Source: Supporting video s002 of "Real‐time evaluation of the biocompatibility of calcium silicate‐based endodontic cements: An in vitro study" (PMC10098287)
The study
The authors culture human periodontal ligament cells, taken from extracted healthy third molars, in medium conditioned for 3 days by set disks of one of seven endodontic sealer or repair cements. They follow proliferation, confluency, viability and morphology by live imaging for 5 days, with unexposed cells as negative control.

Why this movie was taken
It is one of the time-lapse recordings of cells cultured with a cement test medium. The file has no cement label; it is probably Tubli-Seal or TotalFill BC Sealer, but which one is unsure. Single panel, IncuCyte S3, 10x objective: grey is the transmitted-light image of the cells; green is a fluorescent overlay that the paper does not name, probably the dead-cell marker used for the viability readout. Imaged every 3 h; printed clock runs from 0 d to 5 d. Scale bar 400 µm; field 1.75 x 1.29 mm.

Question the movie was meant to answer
Do cell number, shape, coverage of the well and green signal change over 5 days in this medium, and if so when and how?

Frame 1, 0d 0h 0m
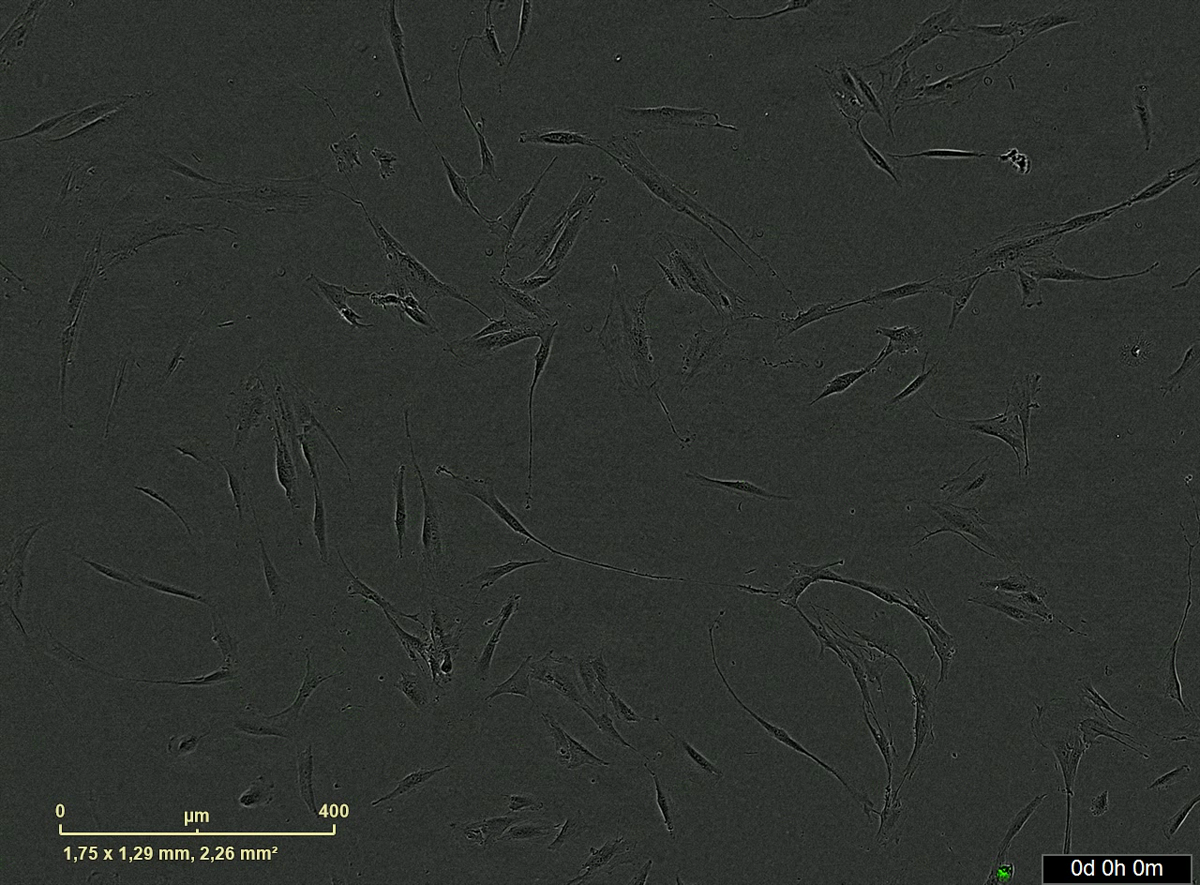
Periodontal ligament cells are fibroblast-like cells that in the body anchor the tooth root to bone by making and remodelling collagen. On plastic they grip through focal adhesions, pull themselves into spindles with actin stress fibres, crawl, and divide until they form aligned, confluent sheets. This experiment asks whether substances leached from a set cement interfere with that. Calcium silicate materials typically release calcium and hydroxyl ions, whereas zinc oxide-eugenol sealers such as Tubli-Seal can release zinc and eugenol, which are often toxic to cells; which applies here is uncertain.

At the start the population is sparse but established. Most cells are flat and spindle-shaped or stellate, some with tails of 100 µm or more, so they have already attached, spread and polarised. A few broad, very thin cells are spread almost to invisibility. Neighbours touch end to end in loose chains or small parallel groups, but bare plastic dominates, leaving ample room to migrate and proliferate. A few compact, bright-edged cells or clumps may be retracting, dying or simply poorly spread. Only one obvious spot of fluorescence lies at the lower edge; if the marker reports membrane breach, nearly all cells are still intact, giving a healthy baseline.

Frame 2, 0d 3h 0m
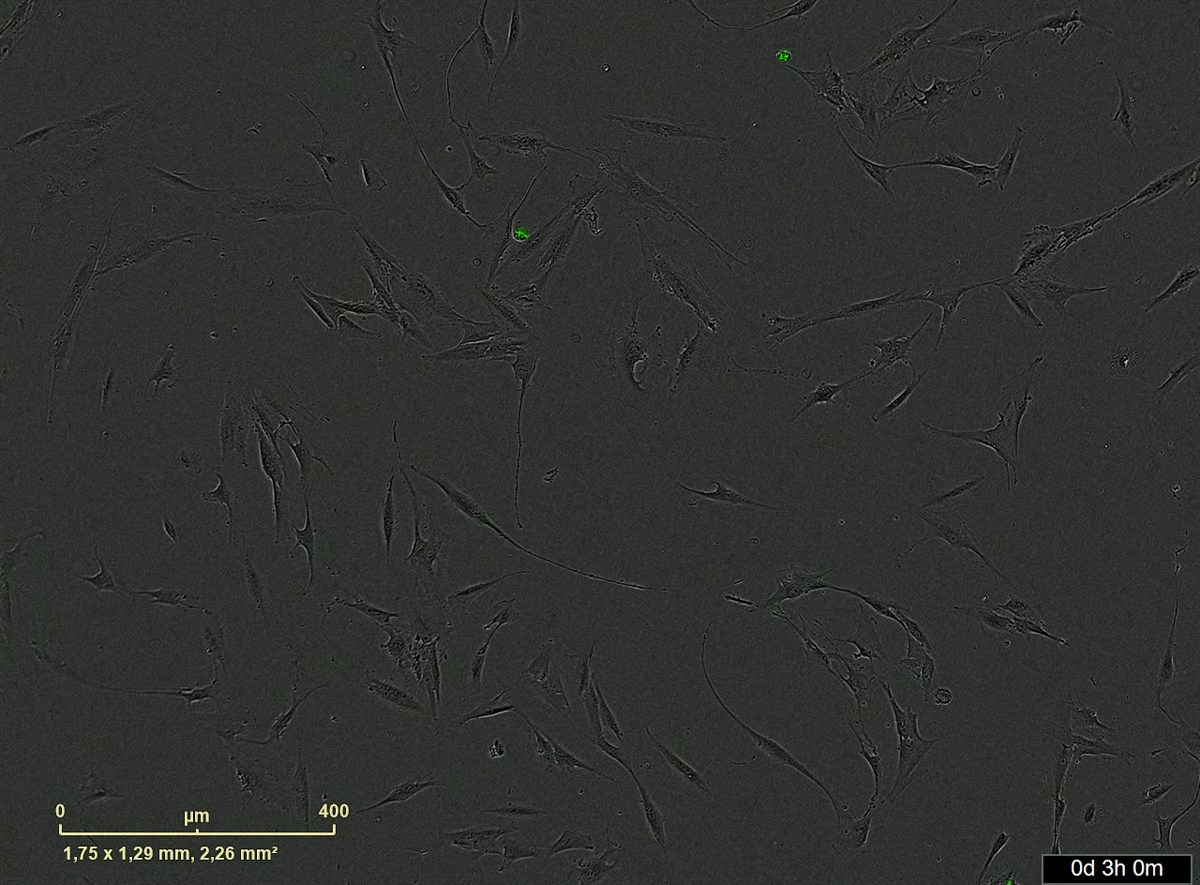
Most cells are actively crawling and spreading, which argues against an immediate toxic shock. Two bright-edged clumps flagged earlier, one left of centre and one at the upper right, have flattened into spindles and branched cells, so they were poorly spread rather than dying. This probably reflects new actin-driven protrusions and adhesions after handling.

A long-tailed cell in the centre shows how they move. Its front and body advanced by tens of µm while its tail withdrew, leaving a faint line that is probably retraction fibres. A neighbour has spread a broad, thin end. Another cell's long tail stayed anchored and looks more beaded, which can be either slow retraction or early stress.

Two compact round bodies are newly positive. If the marker reports membrane breach, a few cells have died, or dead cells have drifted in; attached spindles remain largely negative. I see no clear division, and coverage is about the same, so proliferation cannot be judged yet.

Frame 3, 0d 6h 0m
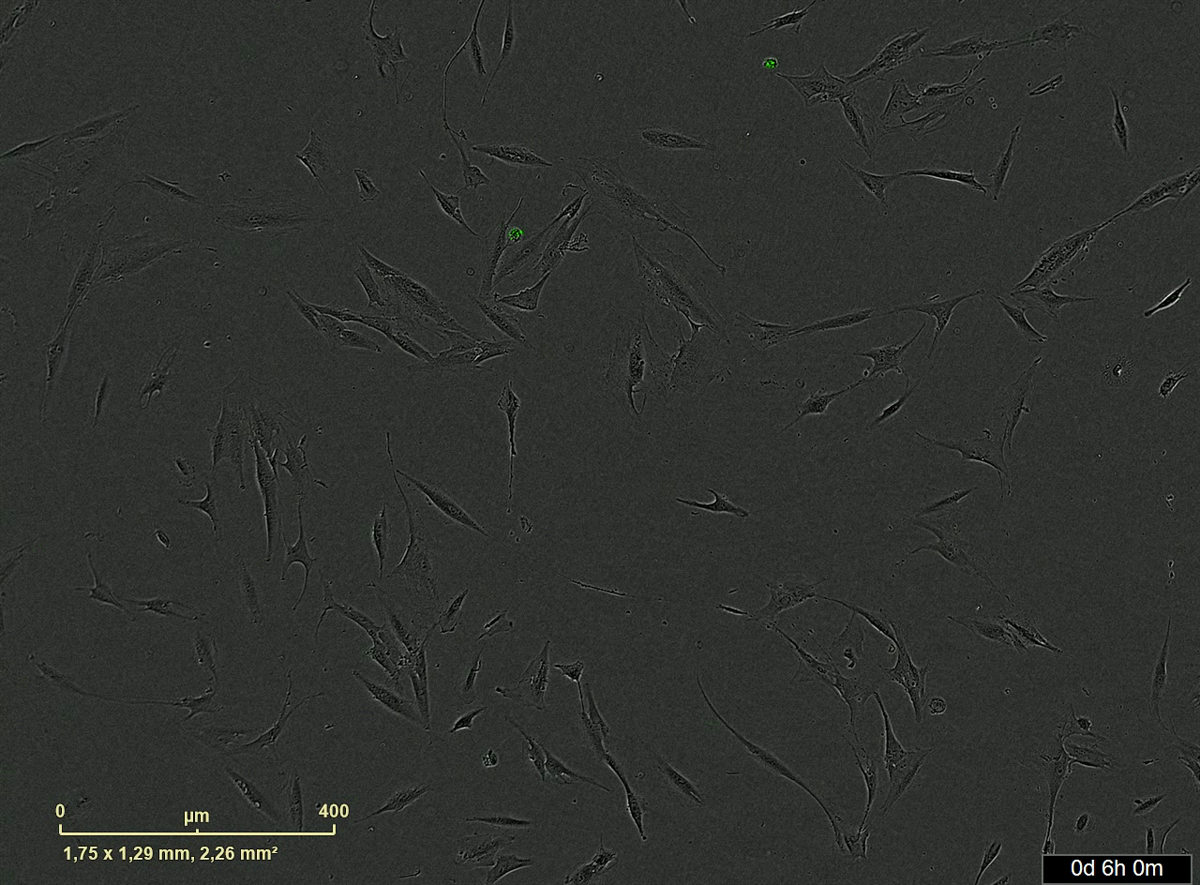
The cells are still migrating, and the long-tailed cell in the centre now completes its rear release by breaking its own tail. Its body has become a short spindle, while the far part of the tail stays stuck to the plastic as an isolated strip. Actomyosin contraction probably pulled against rear adhesions that did not let go, so the membrane tore and the cell kept moving. Fibroblasts do this in ordinary culture, so it does not by itself indicate toxicity.

The cell above it has left its group, moving about 50 µm toward its still-anchored tail, which has shortened and thickened. Its narrow, beaded shape could be contraction while reversing direction or early stress. To the right, two cells have spread into broad, thin sheets, showing that new adhesion is still possible.

No new cells have turned positive. The same two round bodies persist, and one now has several bright spots, perhaps from fragmenting DNA. I see no clear division, and coverage is essentially unchanged.

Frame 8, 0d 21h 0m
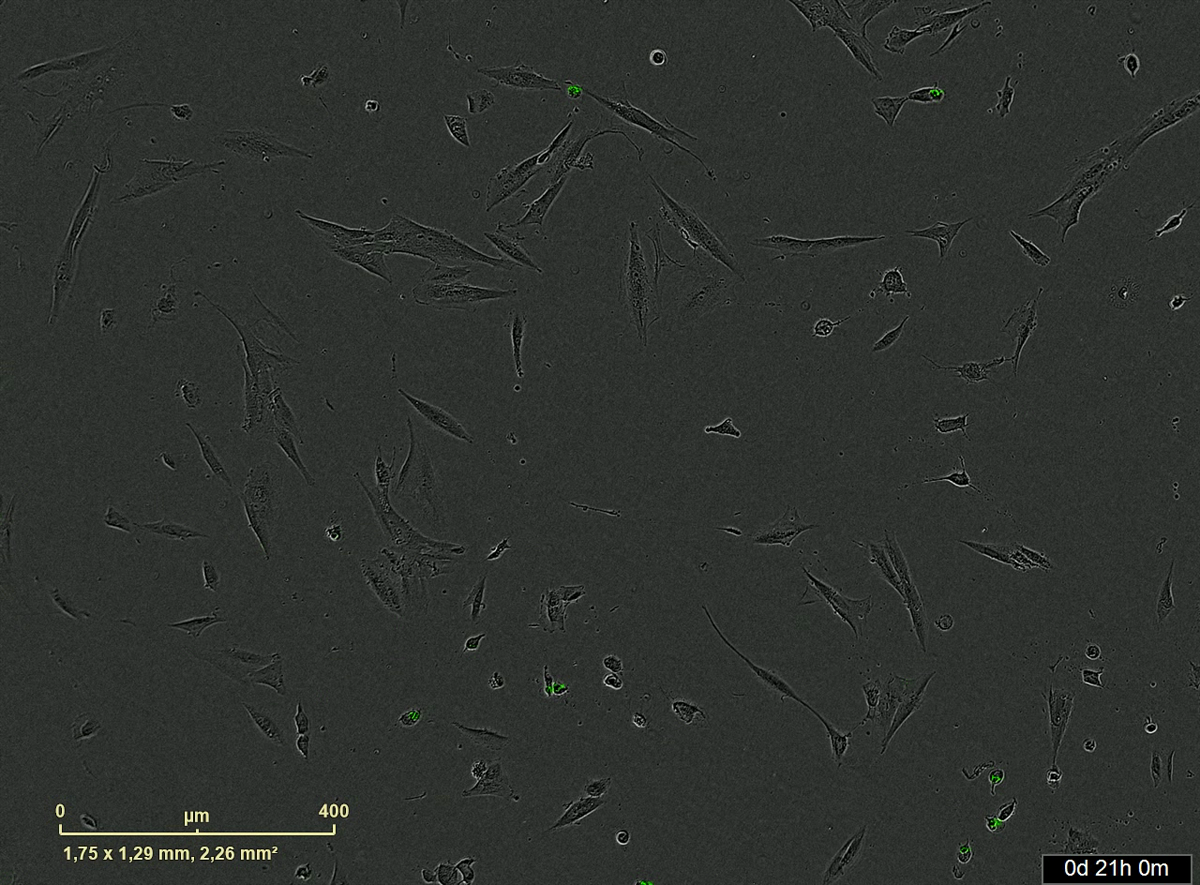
The population has moved from crawling to retraction and scattered death, so the medium, or the stress of culture, now looks harmful after a delay. By 9 h a spindle near the top has rounded completely, and it stays round, single and unlabelled through 21 h. That is far too long for ordinary mitosis, so it has probably lost its adhesions. Two stellate cells right of centre contract over the same hours, one becoming nearly round, and the central short-armed cell shrinks to a compact wedge and stops moving. Actomyosin contraction with failing focal adhesions would explain this.

New positive bodies appear from 18 h, in the lower half: a lower-right spindle that had already rounded and two more contracted cells. The labelled body at lower right at 15 h is no new death but the one present at the start, back in view after the field shifted. In the upper-right pair, one partner compacts by 18 h and is positive by 21 h, so contraction precedes likely membrane breach, and many rounded cells remain negative. The response is uneven: groups above and left of centre stay spread and elongated. Coverage has fallen only slightly, and I see no convincing division.

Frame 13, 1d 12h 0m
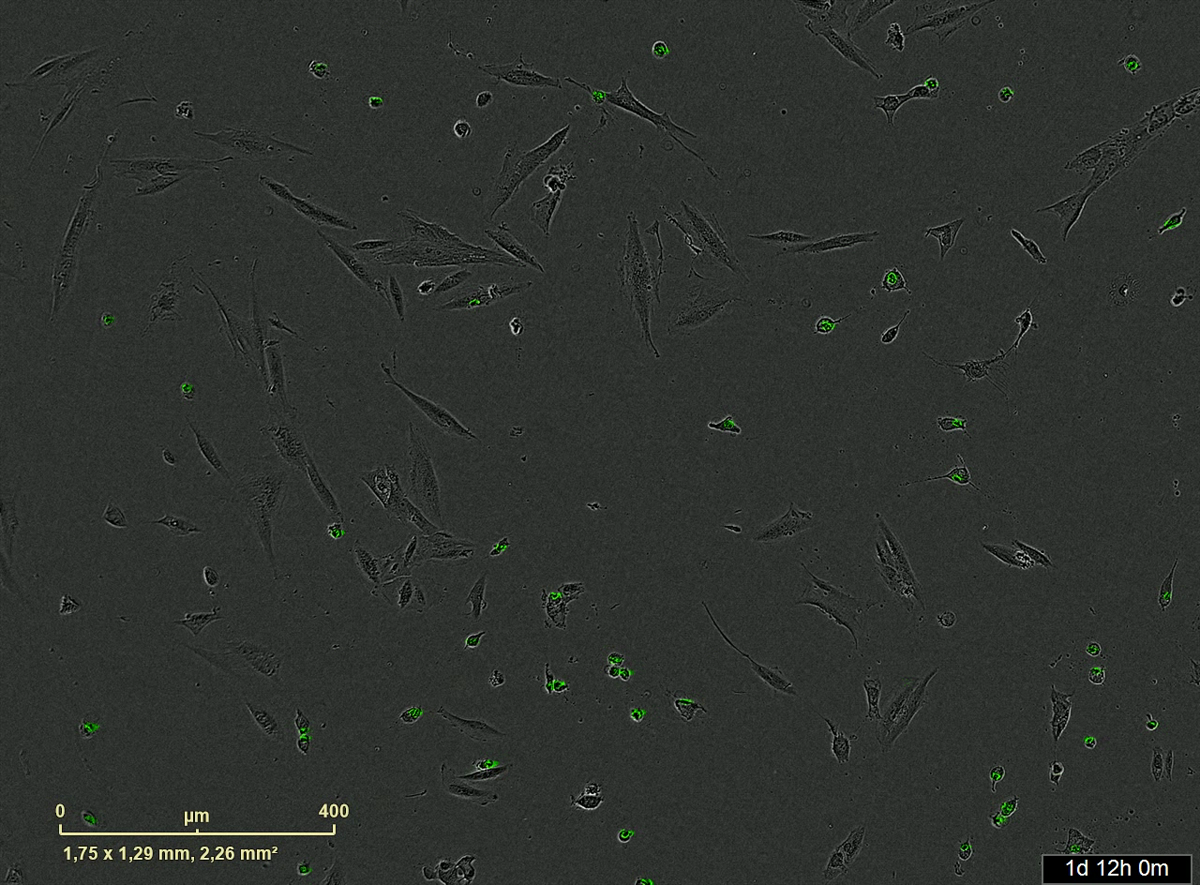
Rounded and shrunken cells are now dying in large numbers, mostly where they stopped. Positive bodies rise from roughly ten to about forty, and most are cells that had already contracted. The nearly round stellate cell right of centre turns positive by 24 h, the central wedge by 27 h, and the second stellate cell and the spindle that rounded by 9 h by 30 h, so that spindle's lag was about 18 to 24 h. The wedge and a tailed stellate cell further below keep their outlines once labelled, so they had probably stopped working well before their membranes failed. This slow loss of adhesion, then of integrity, fits cumulative chemical injury better than sudden lysis, though marker identity and mode of death remain uncertain.

Survivors are mainly long spindles in the left and upper groups, still shifting and separating. The lone long spindle right of centre resolves into two overlapping cells by 24 h, then two end to end, with no rounded stage seen; a hidden neighbour is likelier than a division. Fresh injury continues: one upper-centre cell has become a bright blebbed cluster, and a spindle below it rounded by 27 h, still unlabelled. Loss therefore outpaces any growth.

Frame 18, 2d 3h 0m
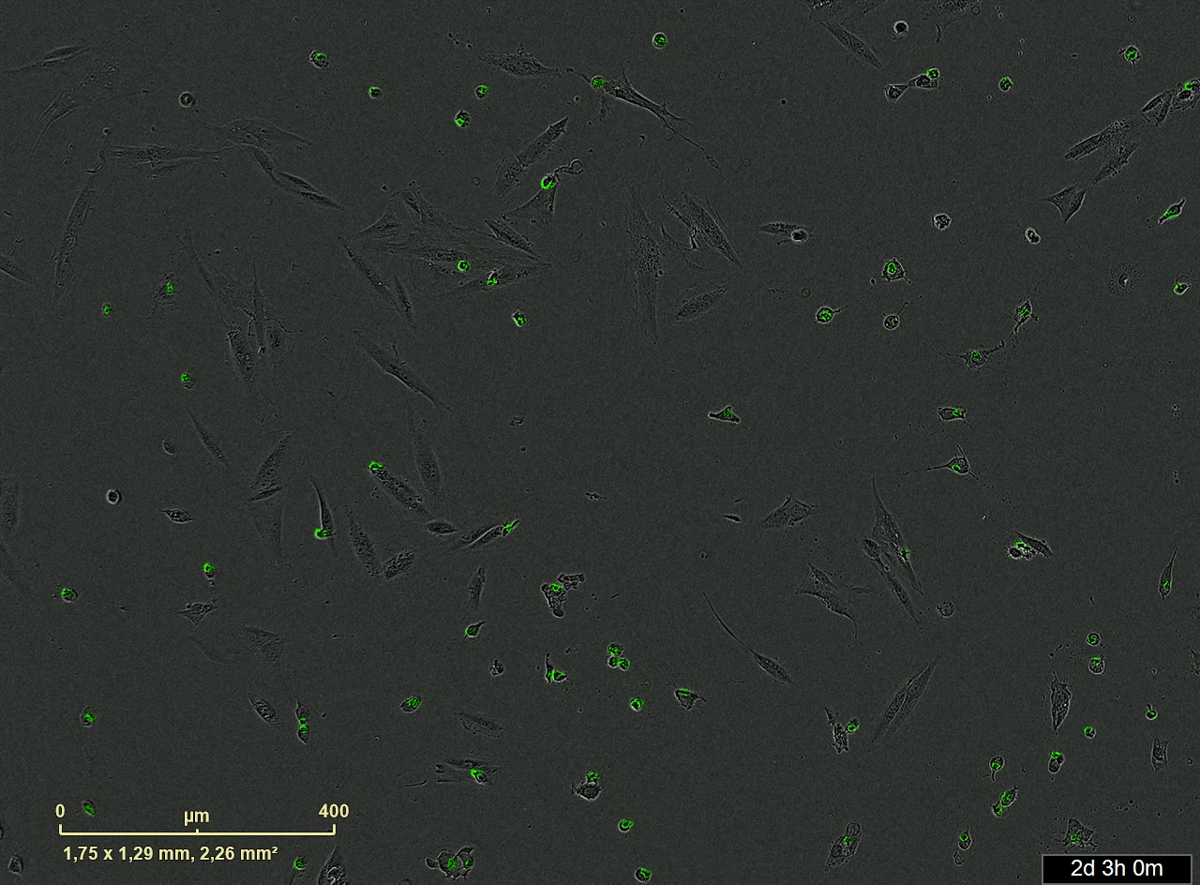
Death continues, but more slowly than in the last interval, probably because the most vulnerable cells have already gone. Positive bodies rise from about forty to nearly sixty, many of them in already contracted cells: the two round cells near the top and the stellate pair at right have become labelled. Contraction also persists: the triangular cell right of centre has rounded without labelling, and one partner of the end-to-end pair compacts between 48 and 51 h, too recently to tell mitosis from injury.

Survivors still crawl and elongate, especially in the left group. One spindle there keeps a positive body that switches repeatedly between its ends, and another elongates with one at its tip. These bodies are probably neighbours' corpses stuck to living cells, perhaps being engulfed, so signal on a spread cell need not mean that cell is dead. Likewise, the upper-centre blebbed cluster turns positive while the cell beneath spreads. I see no convincing division, so the loss is not being replaced.

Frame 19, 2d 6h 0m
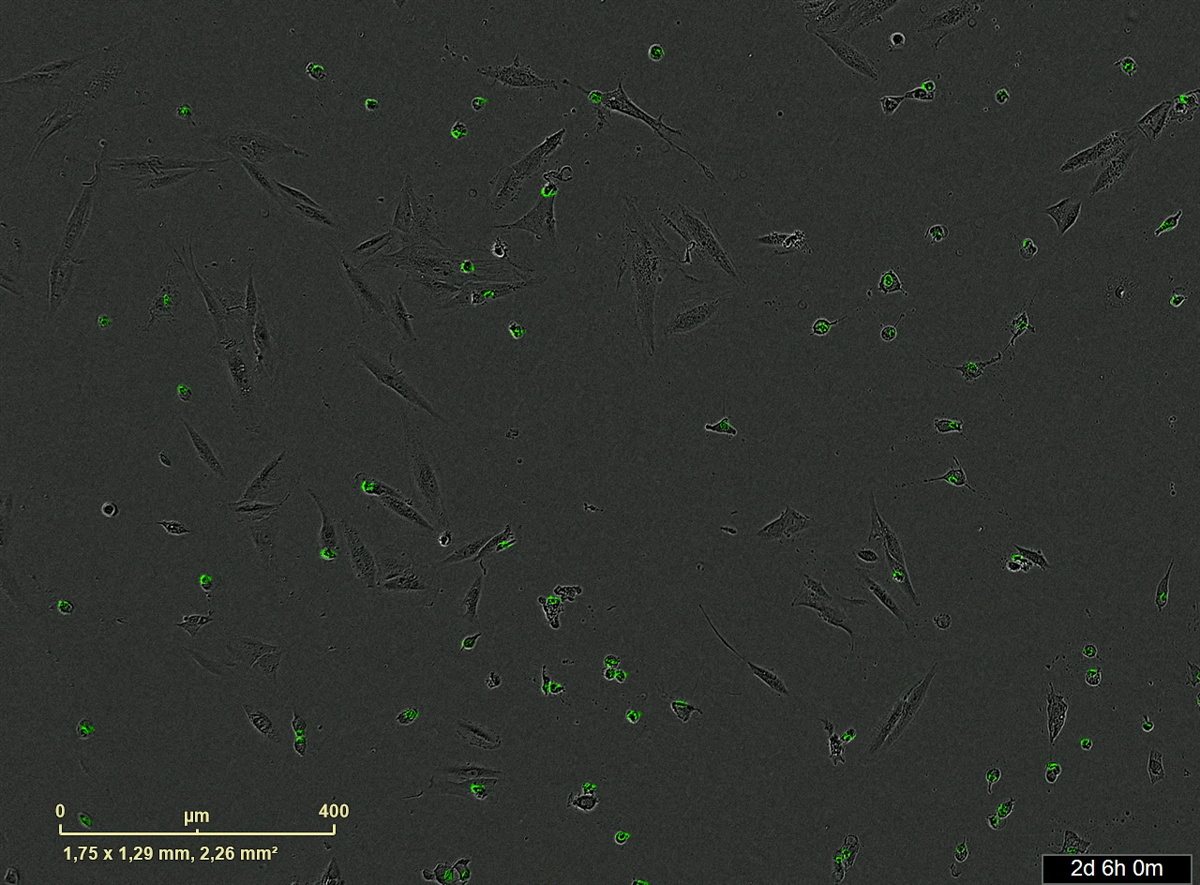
Two processes now run side by side: already rounded cells are losing membrane integrity, while a surviving minority can still re-adhere. At least four compact bodies with no signal or only a faint one at 51 h, three in the right half and one near the upper-left edge, are clearly positive by 54 h. This supports the lag between losing adhesion and probable membrane breach. Two more small, bright rounded cells appear, one in the upper-centre group and one at the tip of a left-group spindle. The compacted partner of the end-to-end pair looks blebbed, which favours injury over mitosis.

Contraction is not always terminal, however. A broad, thin lamella now spreads beside a granular, shrunken cell in the left group, so actin and adhesion machinery still works there. A small neighbour lay against that cell until 45 h, so the lamella may be the neighbour's. Nearby, one broad cell now parts more clearly into two adjoining cells, and the corpse at a spindle's tip sits on two overlapping spindles. Both pairs could already be told apart at 48 h, the overlapping one well before, so neither records a division in this interval and regrowth remains unproven.

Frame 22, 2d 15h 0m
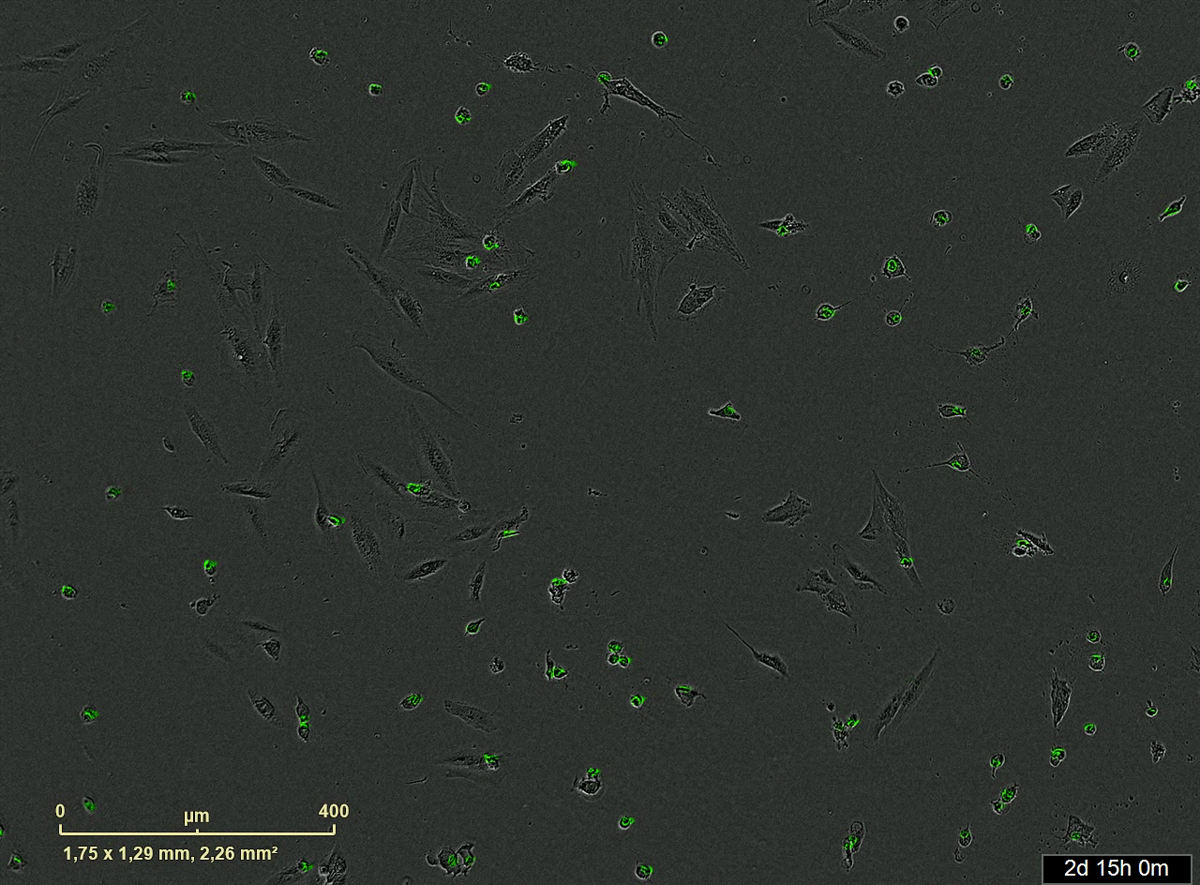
Death has slowed to a handful of cells, and most new labelling again follows earlier contraction. The small rounded cell in the upper-centre group turns positive by 57 h, only hours after appearing. The blebbed partner of the end-to-end pair is labelled by 63 h, which further favours injury over mitosis, and so is a long-rounded cell at far left.

Injury is still being initiated, however. A spiky cell near the top shrinks within 3 h, leaving beaded material that is probably retraction fibres. A broad oval cell below the central group has contracted to a bright-edged body by 60 h; neither is labelled. Delayed death from accumulated damage could explain this as well as continuing release of a toxicant.

Survivors still move. The spread cell beneath the upper-centre corpse elongates and carries it at its tip, while a left-group spindle's corpse shifts to mid-body, consistent with attachment or engulfment. The two adjoining left-group cells separate, confirming two cells but not a division.

